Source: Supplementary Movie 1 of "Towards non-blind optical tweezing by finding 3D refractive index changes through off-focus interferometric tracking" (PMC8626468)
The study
The authors work on holding and orienting biological objects with several holographic optical traps (focused near-infrared laser spots, wavelength 1.06 µm, steered by a spatial light modulator) instead of coverslips or gels. They also develop a way to sense refractive index changes at the trap positions from the scattered laser light.

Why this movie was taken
It illustrates "blind" trapping, in which traps are placed and moved without any signal telling where they grip the object best. One B-cell, about 10 µm in diameter, is handled by two blind optical traps. The view is a single grey-scale panel that looks like transmitted brightfield; no fluorescent marker is mentioned. The optical axis is the viewing direction. Trap positions are not marked in the two frames checked. There is no clock or scale bar in those frames; the frame interval, the B-cell's species and any treatment are not given.

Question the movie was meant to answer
What happens to the position and orientation of a single cell under the control of two blind optical traps?

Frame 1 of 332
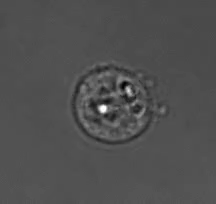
This is a single B-cell, a lymphocyte that circulates in suspension, so with nothing to adhere to, tension in its actin cortex and membrane rounds it up. The outline fits that here: nearly circular and sharply bounded, with no spread lamella, although one side carries a few small protrusions, probably membrane blebs or vesicles still attached. The cell is unlabelled, so contrast comes from differences in refractive index. In lymphocytes generally the nucleus fills most of the cell, and the patchy interior is probably chromatin and nucleoli overlain by a thin layer of organelle-rich cytoplasm.

Two compact bodies stand out, an intense round spot near the centre and an elongated, dark-edged one near the periphery. They could be dense, lipid-rich granules or vacuoles acting as tiny lenses, though leaked trap light cannot be excluded for the round spot.

Optical traps pull toward themselves matter of higher refractive index than its surroundings, so granules and the edge of the cell against the medium could act as handles. The bulk of the nucleus is a less certain one: in other cell types the nucleoplasm is less dense than the cytoplasm [PMC7732746]. A uniform sphere stays free to spin even between two moved traps [PMC7612066]; this cell's uneven interior should give more purchase. The movie's title names the aim, turning the cell across the optical axis with two blind traps. For now the cell looks intact, and the off-centre bodies and protrusions provide landmarks for the rotation.

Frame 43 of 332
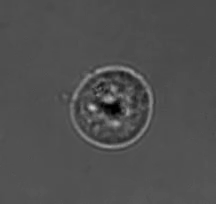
The B-cell is rolling like a solid ball about an axis lying across the view, while its centre strays by only about a tenth of its diameter. The intense inclusion near the centre travels to the cell edge, turns from bright to dark there, then comes back inward to the middle. This fits one dense body carried round from one face to the other, through the focal plane. Meanwhile other granules cross the opposite way, and a small protrusion now sits on the side opposite the original ones. Together these suggest roughly a half turn, rather than organelles moving independently inside a stationary cell.

This is the motion the movie's title announces, a rotation by two tweezers, so the traps are probably being moved to produce it. The torque would come from their pull on dense granules and the cell edge, with the cytoskeleton passing the force to the whole cell. The unmarked traps leave the exact grip unknown. The rim goes from bright to dark and back to bright, which suggests some axial shift too. The round spot's travel and inversion make leaked trap light unlikely.

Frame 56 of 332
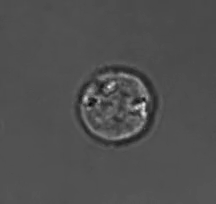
The B-cell keeps rolling about an axis across the view, now by roughly a further quarter turn, and then appears to shift along the optical axis. The dark inclusion moves from the cell's middle to its margin, slowly at first and then faster. Small protrusions on the opposite side swing inward over the cell in the same direction, as they would if both rode on one face of a solid body. A granule of opposite contrast drifts the other way, consistent with the far face. A third cluster barely changes place, so it probably lies near the rotation axis.

The rim then fades and inverts from bright to dark within a few frames. The cell as a whole has probably changed height relative to focus, so its smaller inner outline need not mean shrinkage. The two traps thus keep turning the cell in one sense while its centre stays within about a tenth of a diameter. Height is less well controlled, unless the trap depth or the focus was changed on purpose.

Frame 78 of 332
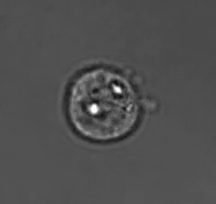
The B-cell has rolled on in the same sense by about another quarter turn, probably completing a full revolution. The intense inclusion leaves the margin, passes inward across the cell and settles just past the centre, bright again. The dark inclusion at the opposite margin crosses the other way, and small protrusions re-emerge beyond it. The granule cluster that lies near the rotation axis shifts less and ends as an elongated, dark-edged body. This matches the opening arrangement: round spot near the centre, elongated body near the periphery, protrusions on one side. The inclusions therefore seem to keep their relative places, probably held by the nucleus and cytoskeleton, so the traps turn the cell without visibly rearranging its interior.

The cell's centre also moves sideways by about a fifth of its diameter, away from the protrusions. Turning and carrying the cell thus go together here, either because the traps are being moved or because they confine it loosely while it rolls. Rim contrast weakens and then recovers, consistent with a brief height change.

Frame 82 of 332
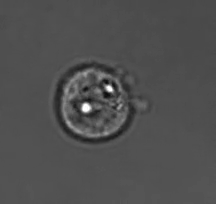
The B-cell has almost stopped rolling and now moves sideways as one body, by about a tenth of its diameter. The rim, both intense inclusions and the protrusions all shift together, away from the protrusion side and in the same direction as the earlier displacement. A few smaller granules move slightly relative to the round inclusion, which allows at most a residual tilt of a few degrees. The torque that drove the rolling has probably fallen close to zero, with the dense interior settled into an orientation that the two traps hold.

The shift is uneven: the cell pauses, jumps, nearly pauses again, then takes a smaller step. That fits traps being repositioned in steps better than steady drift, so the earlier sideways shift may also have been steering rather than loose confinement. Stage movement cannot be excluded. Rim contrast is steady, so the cell's height has probably changed little.

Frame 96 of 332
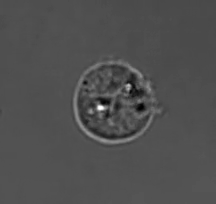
The B-cell largely keeps its orientation while shifting along the optical axis, then moves sideways toward its protrusion side. The rim loses contrast and inverts from dark to bright while the centre is almost still; the sideways travel follows, reaching about a quarter of the cell's diameter and ending fastest. The round and elongated inclusions stay in nearly the same arrangement, separating only slightly, so any tilt is probably small. This strengthens the idea that the traps grip a stable orientation, although height is again changing unless the focus was moved.

The reversal of the earlier sideways direction favours deliberate steering, but stage movement remains possible.

The new focal level reveals a thin branching line between the inclusions and a shallow notch where protrusions attach. The line may be a fold or boundary of the nucleus, or a seam of cytoplasm beside it. Because it emerges as the focal level changes, it is more likely existing structure than newly assembled.

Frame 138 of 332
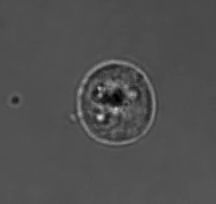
The B-cell first holds its orientation, then starts rolling again and makes roughly a half turn with little net displacement. At first the inclusions and protrusions stay nearly in register. Then the intense inclusion swings to the margin, turns dark and comes back inward as a dark mass at the middle, while granules from the protrusion side cross in the opposite direction. A small protrusion now sticks out on the other side. The cell passes through the views of the opening half turn in the same order, about 100 frames later, so the pause was temporary and the traps have probably been driven through the same movement again.

The outline is now slightly oval, perhaps because the cell is not quite spherical and shows another side.

The rim goes dark and then bright again early on, before most of the rolling. A separate particle in the medium stays bright through that change and turns dark only about 17 frames after the rim has brightened. The two are not in step, so the rim's reversals are better explained by the cell moving up and down than by refocusing. The particle probably drifted in height on its own.

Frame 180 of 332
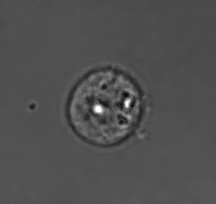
The B-cell rolls through roughly another half turn, completing a second revolution. The dense inclusion moves from the middle to the margin, turns bright and stays near the edge, then crosses inward quickly. Granules that had gathered at the opposite margin cross the other way, and the protrusions reappear on their original side. The landmarks return close to their opening arrangement, so the inclusions probably remain anchored in a cell that turns as an elastic solid. The second revolution repeats the first about 105 frames later, with the same order of views and the same sideways drift as rolling ends. Such regular timing points to traps steered through a repeated cycle; a preferred orientation of the cell is not needed to explain it.

Midway the outline becomes slightly angular, then rounds up again. This may be an irregular side turning past, but brief stretching of the cortex by the traps is possible.

The cell shifts sideways by about a seventh of its diameter, while the free particle ends displaced the other way; stage movement alone cannot explain this. The rim inverts from bright to dark while the particle blurs, fades and resharpens without reversing, so a height change of the cell again looks plausible, without excluding refocusing.

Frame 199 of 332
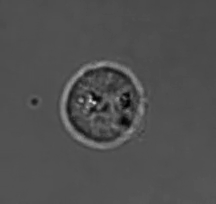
The B-cell stops rolling and holds the pose it reached after the first revolution, while its height relative to focus changes. The inclusions stay nearly in register, with only a slight tilt possible, so the torque is again probably small. The rim's dark contrast first strengthens, then fades and inverts to bright, while the free particle stays dark apart from a brief fading. This favours axial movement of the cell itself, perhaps with some refocusing.

At the new focal level, the intense round inclusion breaks into several small spots. It may therefore be a cluster of granules that focused light as a unit, not the single dense body I proposed; their simultaneous breakup seems less likely. The branching line seen earlier between the inclusions reappears, supporting a lasting internal fold or boundary.

The cell moves away from its protrusion side by about a sixth of its diameter, then returns most of the way. The same excursion and rim reversal followed the first revolution about 105 frames earlier, so they are probably part of a repeated handling cycle. The particle moves out about half as far and matches the cell on the return, so a shift of the view or shared flow may account for that part.

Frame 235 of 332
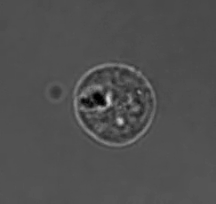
The traps roll the B-cell out of the repeated pose for a third time, by about a third of a turn in the same sense. At first they turn it little: the intense spots merge back into one bright inclusion as the rim loses its bright contrast and turns dark. This reversible merging supports a granule cluster seen at different heights rather than a breakup. Then the rim brightens again and the cluster moves to the margin, where separate grains are visible, and comes back inward as a dark, elongated mass. Granules from the protrusion side cross the opposite way and the protrusions largely leave view, as expected for a cell turning as an elastic solid.

The cell first shifts sideways by more than a fifth of its diameter, falls back to about a seventh, and then stays almost in place while it rolls. The sideways move, the rim changes and the start of rolling come in the same order as before the second roll, which again suggests repeated steering. The free particle then keeps approaching and blurs, perhaps carried by flow from the turning cell or pulled by a trap; a refocus could add to the blur.

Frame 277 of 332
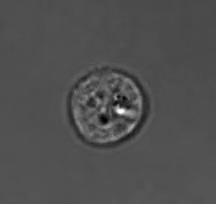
The traps turn the B-cell through roughly another half turn in the same sense, bringing a third revolution close to completion. The rolling is fairly steady: the dense granule cluster crosses the cell as a dark mass, reaches the opposite margin, turns bright there and starts back inward. A bright granule on the other face travels the opposite way, turns dark at its own margin and also returns. These mirrored reversals fit inclusions acting as small lenses above and below focus, carried by an elastic solid cell.

Protrusions re-emerge on the margin the cluster had left and swing inward. The rim inverts from bright to dark, beginning on that side, so an uneven surface or tilt probably adds to a change in height or focus. The outline becomes slightly angular, perhaps an irregular side.

After a small opposite shift, the centre moves about a sixth of a diameter toward the free particle. The particle fades from view beside the cell; overlap, attachment or defocus could explain its loss.

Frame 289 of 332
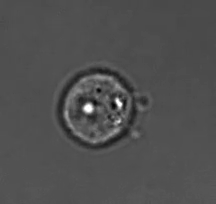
The traps turn the B-cell through the last part of its third revolution, and rolling then nearly stops in the pose reached twice before. The turn is fastest early to midway: the bright granule cluster crosses the centre while a dark mass on the other face swings toward the protrusion side. The round spot, elongated body and protrusions then regain their familiar arrangement. This return again comes about 105 frames after the last one. Such regularity fits steered traps at least as well as an orientation the cell prefers, since a pose would also recur if the traps simply pause at the same point of their path.

The bright cluster shortens from a streak to a round spot as it crosses. It may be a row of granules now seen nearly end-on, focusing light along its length. The dark mass resolves into fine grains near the margin, so it too is probably a cluster.

Once rolling slows, the cell shifts by about a tenth of its diameter away from its protrusions. The lower bleb and a pale inner bleb follow it and are probably attached. A darker outer body also emerges beside the inner bleb; it could be the lost particle, carried round loosely by the turning cell. The rim stays dark and strengthens, suggesting a modest height or focus change.

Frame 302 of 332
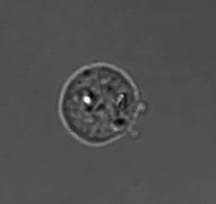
The traps hold the B-cell close to its repeated pose while its height or the focus changes. Its rim fades, almost vanishes and reverses from dark to bright, yet the main inclusions largely keep their arrangement. The round one moves a little toward the far margin and elongates, allowing a small tilt. The elongated body resolves into grains, the cluster below it darkens, and the short line between the inclusions reappears, as in earlier holds. This looks like another level through a stable interior.

The cell moves slightly away from its protrusion side, then back by about a tenth of its diameter. An inner bleb keeps its distance from the cell, but the outer body does not follow: it drifts slightly outward as the cell recedes, then inward as the cell returns, and meets the bleb. It is therefore probably the free particle or a loose tether, and its opposite motion argues against the whole view being shifted. It reverses from dark to bright a few frames before the rim, so the focus or the body's own height changed too.

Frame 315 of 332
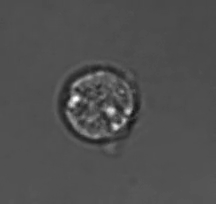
The traps tip the B-cell out of its repeated pose for a fourth time and begin another roll in the same sense, so far about a tenth of a turn. First the cell shifts about a seventh of its diameter toward its protrusion side and its rim changes quickly from bright to dark while orientation nearly holds. A faint distant particle stays almost in place during that shift, so the cell is being moved rather than the view; trap steering is the likelier cause. Only then does the cell turn clearly, as its centre drifts back. A height or focus change again precedes rolling, but the rim now stays dark as the roll gathers, whereas earlier rolls began with a bright rim. This roll probably starts from a different height.

The round inclusion moves to the margin and separates into grains, as at earlier turns, while granules from the protrusion side swing inward with it. The line joining them also tilts, so the rotation axis is probably slightly oblique this time. The lower protrusion travels about a tenth of the way round the margin, farther than this tilt explains. It may be a flexible tether or a loosely attached particle carried by flow.

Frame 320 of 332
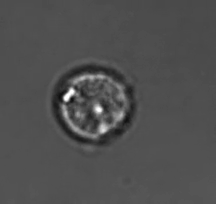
The traps now turn the B-cell partly about the optical axis as well as rolling it, and then the motion nearly stops. The marginal granule cluster, the granules on the protrusion side and the lower protrusion all travel the same way round the cell, by roughly 10 to 20 degrees, mostly early in the interval. The inner bright granule also moves inward more than this spin explains, so some rolling continues. Two traps side by side can swing a cell this way if the line between them turns, or if unevenly placed dense material is drawn into them; which applies here cannot be told.

The shared spin means the lower protrusion is more probably attached than I suggested last time. The cluster sharpens into two bright, abutting grains while fine internal texture fades, suggesting a small height or focus change. Once turning slows, the cell shifts sideways slightly and a faint distant particle moves similarly, so flow or stage movement may contribute.

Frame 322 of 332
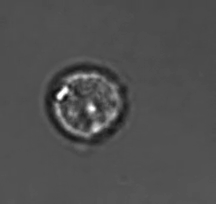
The traps hold the B-cell in its new tilted pose while it shifts sideways as one body, by slightly less than a tenth of its diameter, toward the side carrying the marginal granule cluster. The cluster, the inner bright granule and the granules by the lower margin keep nearly the same spacing, and no further spin is evident. Optical torque is therefore probably small for now, with the nucleus and cytoskeleton still holding the inclusions in place. The cell moves in both steps, slightly farther in the second, and its rim contrast barely changes, arguing against a large height change.

The faint distant particle moves only about half as far and along a different line, and another faint speck shifts even less. Stage movement alone therefore cannot explain the displacement; trap steering is more likely, perhaps with some flow. The lower protrusion travels with the cell, further supporting attachment.

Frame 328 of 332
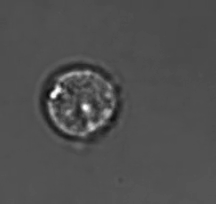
The traps hold the B-cell in its tilted pose while it moves sideways by a little less than a tenth of its diameter, still toward the side carrying the marginal granule cluster. The cluster and inner bright granule keep nearly constant spacing, so net torque is probably still small and the interior travels with the cell as an elastic solid. The motion is fairly continuous and dies away toward the end, unlike the stepwise shifts seen earlier. A cell settling into a displaced trap would slow in this way, but flow could also produce it; the distant particle again follows only partly and on its own path, so stage movement alone does not.

The inner bright rim thins while granules near the opposite margin and fine internal texture become clearer, probably because another level comes into focus. The distant particle sharpens from a faint ring to a dark spot early on, favouring some refocusing.

The lower protrusion seems to lag slightly behind the body. It may be attached by a flexible tether dragged through the medium, rather than rigidly fixed.

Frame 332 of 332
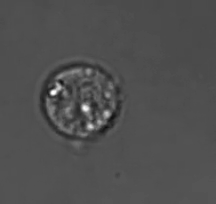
The traps hold the B-cell nearly still in its tilted pose for the movie's last moments, while the level in focus changes. The inner bright granule stays in place, and the marginal cluster moves outward only slightly, so little tilt remains and net torque is probably near zero. The dark rim narrows and its inner bright band fades, while granules along the protrusion side resolve into separate spots. They probably lie in the thin cytoplasm between nucleus and cortex; the arcs emerging deeper inside may be nuclear folds or chromatin.

The distant particle approaches by less than a tenth of a cell diameter while the cell stays put, which supports trap confinement against drift or flow. The particle also darkens, so refocusing probably contributes. The lower protrusion sharpens into a wedge joined to the margin, further supporting attachment.

Overall, the two blind traps turned the cell through about three full revolutions in one sense without losing it. Each revolution repeated the last about every 105 frames, so the turning was probably steered. The fourth roll stopped early, with the cell tilted and about 0.4 diameters from where it began; the movie cannot show how stable this last pose is.

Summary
A B-cell in suspension is rounded by cortical tension, and its granules and its edge against the medium give two traps something to grip. The cytoskeleton probably passes their pull to the whole cell. Without a clock, times are frame numbers. The cell made about three revolutions in the same sense, mostly about an axis across the view, completing them near frames 76, 181 and 285. Between rolls it paused in nearly the same pose (about 76–108, 181–214 and 285–305). The whole sequence of views, sideways drift, quick return and rim reversals repeated about every 105 frames. A fourth roll began after about frame 306, from a different height. By frame 320 the cell had also turned about 15 degrees about the optical axis, and it ended tilted at 332. Sideways shifts were mostly a tenth to a quarter of a diameter, and the cell finished about 0.4 diameters from its start. The granule clusters returned to similar relative places, as expected if an elastic solid interior was carried round.

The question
The movie answers this largely. Its title names rotation of one B-cell across the optical axis by two blind traps, and that is what happens: the cell stayed together and in view, and frames 1, 82, 180 and 285 show nearly the same pose whole revolutions apart. The regular 105-frame cycle points to steered traps; a pose the cell prefers could contribute but is not needed. In the paper's movie of a cell cluster, overlaid marks that are probably the traps travel while the background stays fixed, so steering is how these cells are handled. Control was incomplete. The centre wandered with each cycle, the fourth roll gained an unplanned-looking spin and stalled, and frames 315 and 332 show a different, tilted pose. Trap positions are unmarked here and there is no untrapped control, so the grip and any loose fit cannot be read directly. Free particles did not share the cell's third return (302–306), which rules out stage movement there, but one did share most of the second (193–199). The rim often reversed out of step with nearby particles, so the cell itself probably changed height, with some refocusing possible.

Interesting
1. The granule clusters keep their arrangement through three revolutions. They may be anchored by the cytoskeleton or wedged beside the nucleus. I am fairly confident that they turn with the cell, but not of the cause. They may also be the main handles, since in other cell types nucleoplasm is less dense than cytoplasm [PMC7732746]. Label lysosomes, lipid droplets and nucleus, then repeat the rotation after actin or microtubule depolymerisation.

2. The protrusions gather on one side, and a wedge stays joined to the margin late on. They could be blebs, a uropod remnant, or membrane damaged by handling or trap heating. Attachment is likely; their identity is uncertain. Compare trapped and untrapped cells using membrane and actin dyes, annexin V and a viability dye, across laser powers.

3. A line between the inclusions reappears in the recurring pose at certain focal levels (96, 199, 302), branching in the first two; a shallow notch is clearest at 96. The line may mark a nuclear fold or indentation. In resting lymphocytes, B-cells included, the centrosome is tethered to the nucleus [PMC4802043], so it could lie nearby. Confidence is low, since overlapping granules could mimic a line. Combine DNA, lamin and centrosome labels with three-dimensional imaging.

